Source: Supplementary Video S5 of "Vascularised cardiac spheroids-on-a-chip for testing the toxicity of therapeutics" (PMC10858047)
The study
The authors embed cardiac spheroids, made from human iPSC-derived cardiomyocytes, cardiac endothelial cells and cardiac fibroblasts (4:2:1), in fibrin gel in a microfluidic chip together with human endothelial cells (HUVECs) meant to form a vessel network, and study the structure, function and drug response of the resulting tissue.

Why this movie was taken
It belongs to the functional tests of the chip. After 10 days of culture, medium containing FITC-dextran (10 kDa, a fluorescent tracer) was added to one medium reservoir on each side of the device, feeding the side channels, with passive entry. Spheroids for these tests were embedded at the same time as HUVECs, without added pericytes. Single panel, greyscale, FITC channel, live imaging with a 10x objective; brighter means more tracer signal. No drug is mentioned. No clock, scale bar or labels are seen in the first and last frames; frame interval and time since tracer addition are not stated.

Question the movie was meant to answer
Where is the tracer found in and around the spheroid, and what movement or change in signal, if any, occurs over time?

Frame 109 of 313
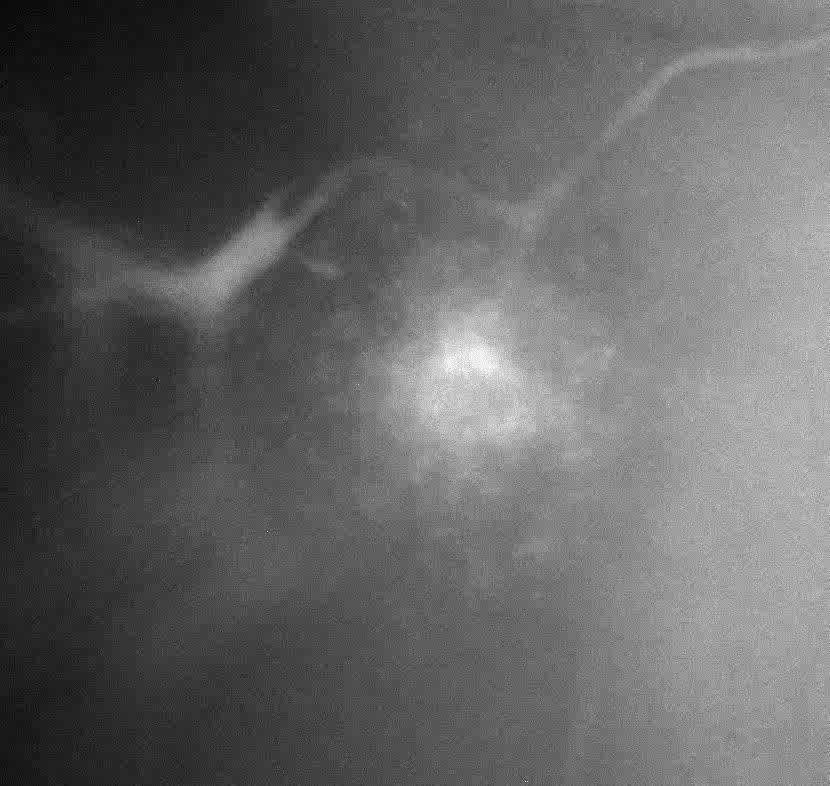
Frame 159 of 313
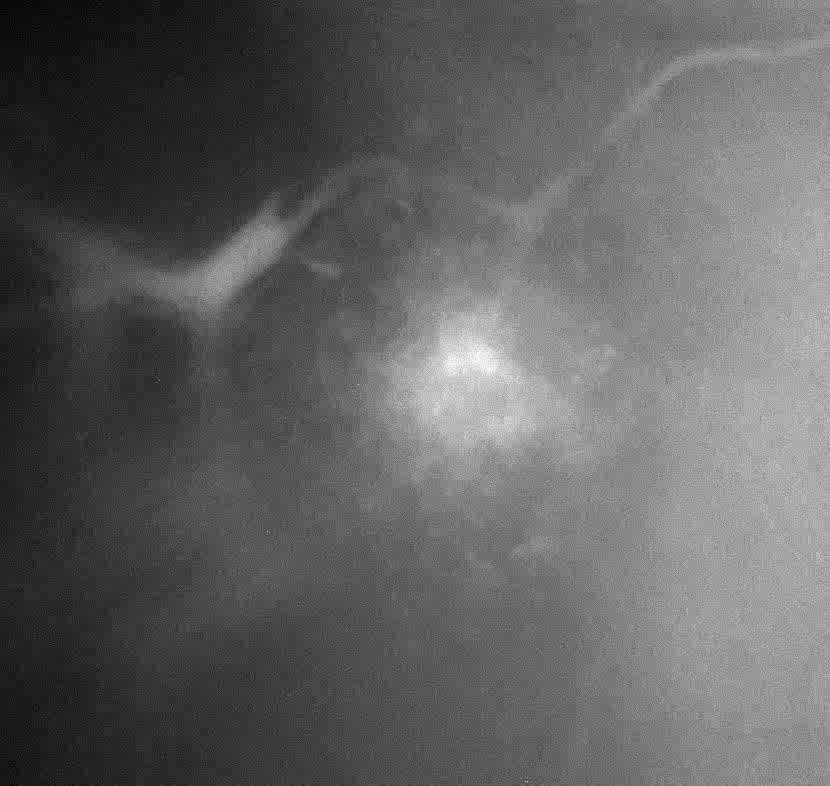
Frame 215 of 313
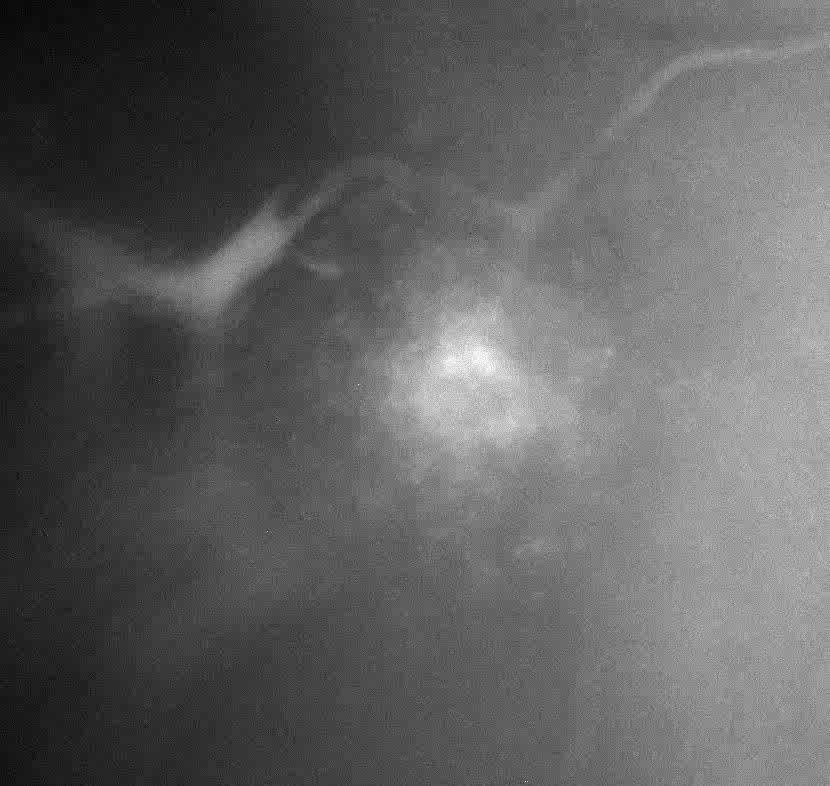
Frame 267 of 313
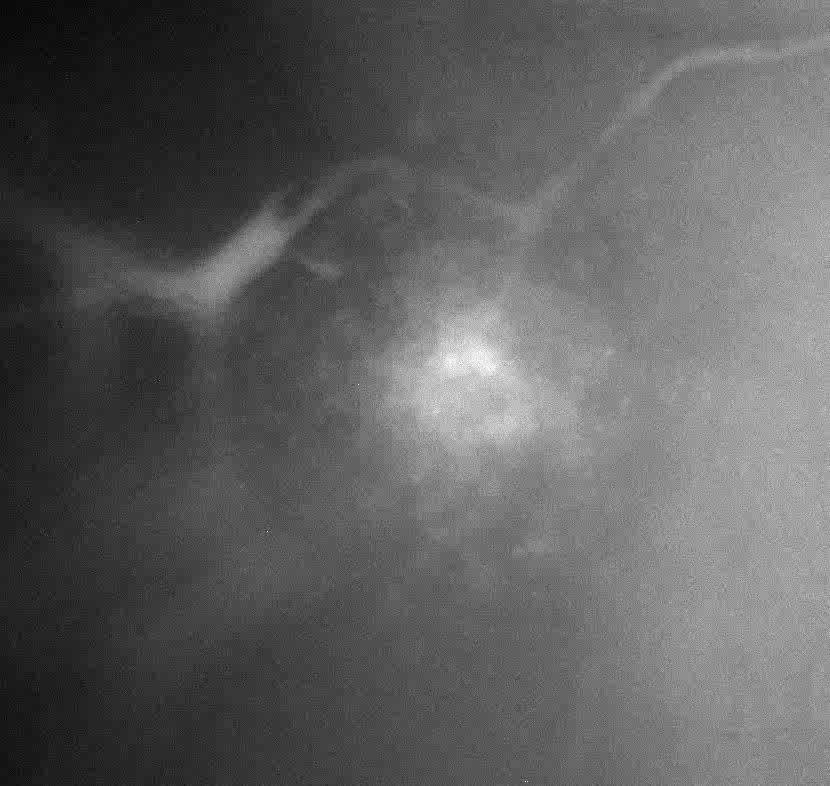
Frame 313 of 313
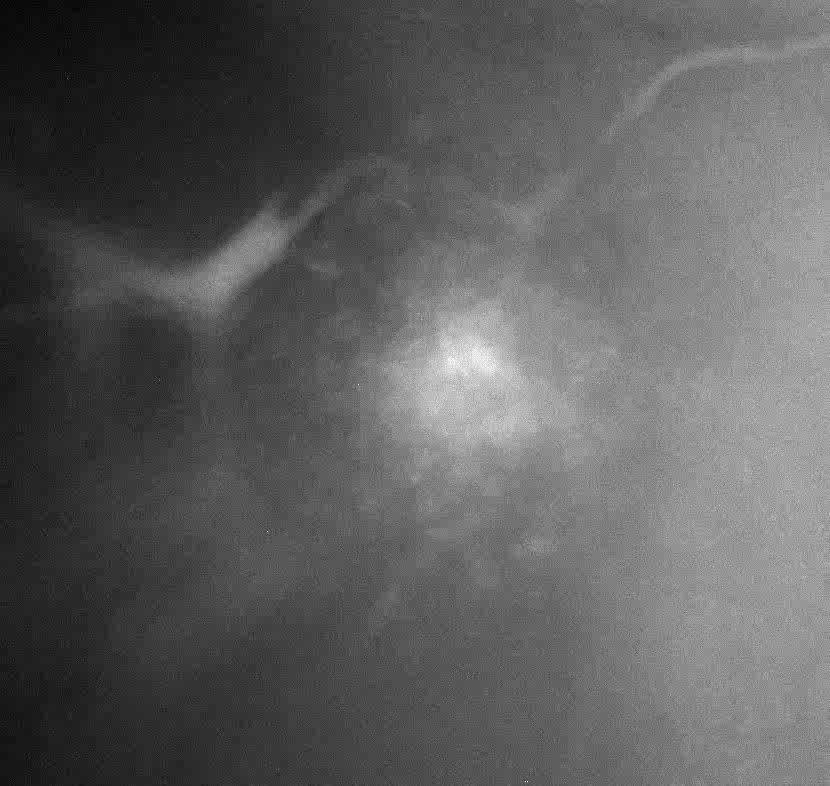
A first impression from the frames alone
A branched strand fills late with tracer, from the spheroid side outward. Seen: the strand is not distinguishable through frame 159, starts to brighten near the spheroid at about frame 200, gains a side limb around frame 240, and is a thin line with a still-advancing tip by 259-313, while older lumens and gel only fade. Inference: tracer is moving through an existing channel whose inlet lies under, beside or within the spheroid. If it is endothelial, the spheroid side is upstream, which would be evidence of a route past or through the tissue. An elongated cell loading through a damaged membrane, or gradual focus drift along a tilted strand, remains possible.

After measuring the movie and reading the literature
Side branch at beating heart spheroid fills late
In one movie, a branched strand beside a beating ball of lab-grown heart cells lights up with fluorescent tracer from its inner end outward, either because a vessel-like channel fills late or because one or two long cells become leaky.

The reader saw a thin branched strand light up late below a beating cardiac spheroid. It is real, in one event of one fluorescence movie. Maps are blank there in frames 61-144; a short segment appears at the spheroid's lower margin around frames 190-200, and signal then extends about 200 pixels down-left, slowing as it goes. All 22 of 22 bins along the line cross threshold, in outward order (rho 0.98), though 5 of 21 neighbouring steps are reversed. The line gains 6.9 grey levels against at most 1.3 in 2,000 displaced copies, and is absent before frame 160 in 4 of 4 beat phases. Drift stays below 0.35 px; one neighbouring patch sharpened by 6%, too little and in the wrong pattern to make the strand.

What the strand is remains open. The tests that would decide it, CD31 and lumen imaging, beads, a viability dye and frame times, do not exist for this strand. The one test I could add went against a visible inlet: on 4 of 4 lines continued inward, the signal stops 36-48 px from the start and no connected front lies beyond. The limb also lights first as a separate spot, and the strand has two brightness maxima. A late-filling vessel-like channel fed from another focal plane is still the best single reading, at about even odds, because of the even width, branching, outward order and a length near 400 um by a scale taken from Fig 6B. CD31 strands do leave that margin in the paper's confocal image. One or two long cells becoming leaky is a serious rival at about one in three. The apparent width is about twice the mean vessel diameter plotted for this embedding, blur included.

So the reader's "spheroid side is upstream" is right only as the order of brightening. Tracer passing through the tissue is not shown, and neither is beat-driven flow: frame interval is unknown, and the folded beat may be undersampled.

The paper says in general that dextran reaches the spheroid through vessels and that beating may drive flow, unproven; it does not mention this strand, and its still does not show it. Perfused vessels with oscillating beads in beating microtissue are known (PMC10362508), as is dextran in a sprout joining spheroids (PMC7592787). What is left is one time-resolved filling event, worth a repeat with a z-stack, beads and a viability dye.

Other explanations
1. One or two elongated cells becoming permeable during illumination, dextran spreading inside (about 33%). For: sudden start at one place without a feed, two bright lumps, gradual 3% slowing of the beat, cTnT-positive projections at the spheroid margin. Against: about 400 um length and 19-24 px width, if the scale holds. Not testable without a viability dye.
2. An interstitial cleft or track (about 12%). For: no endothelial marker. Against: even width and branching.
3. Focus drift along a tilted strand (about 3%). For: one neighbour patch sharpened 6%. Against: other patches 3% or less, drift at most 0.35 px, inner part stays bright while outer part appears.
4. Compression, beat-phase or display artefact (about 2%): against, 4 of 4 phase bins and 2,000 placebo lines.
Transport: undecided. A distance-squared fit leaves 6.9 frames residual, a straight line 8.8, so the front slows. Using 37 beats/min as clock gives roughly ten times free diffusion of 10 kDa dextran (inference), but the folded beat is fast outward and slow inward, so it may be undersampled.

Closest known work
Nearest: PMC10362508 (passages opened): hiPSC cardiac microtissue in fibrin on chip; 2 um beads enter its vessels and contraction gives bidirectional, oscillating bead movement. Same: perfusable vessels in a beating tissue. Differs: beads show lumens there; here one unproven strand.
PMC7592787 (passages opened): FITC-dextran inside HUVEC/fibroblast spheroids and running through the sprout joining two spheroids, under imposed pressure, not cardiac.
PMC10873332 (passages opened): beads through anastomosed spheroid/HUVEC networks under pumped flow.
PMC10586606 (title and opening only).
Left as new: only the time course of one late outward tracer front at a beating spheroid.

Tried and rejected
- Focus drift, tissue shift, beat-phase sampling, repeated frames: tested, do not explain it.
- Inward feed: not found on 4 of 4 lines; the limb line likewise shows nothing beyond about 84 px. The bright core limits sensitivity (noise SD up to 0.43).
- Limb filling from the junction: not supported. One background choice puts the gap at 3-SD frame 199, another at 233-292.
- Empty dark tube beforehand: none.
- A dip at x=485-505,y=478-496 in the ratio maps before filling: no clear event in raw signal.
- Filling step per beat: fixed-line signal shifts about 0.6 with phase late, which motion alone would give.
- My first report said the beat rate was steady; it slowed about 3%.
- Scripts 3 and 4 failed on an indexing slip, rerun as a check.
- The source paper was opened alongside the first full kymograph, earlier than instructed.

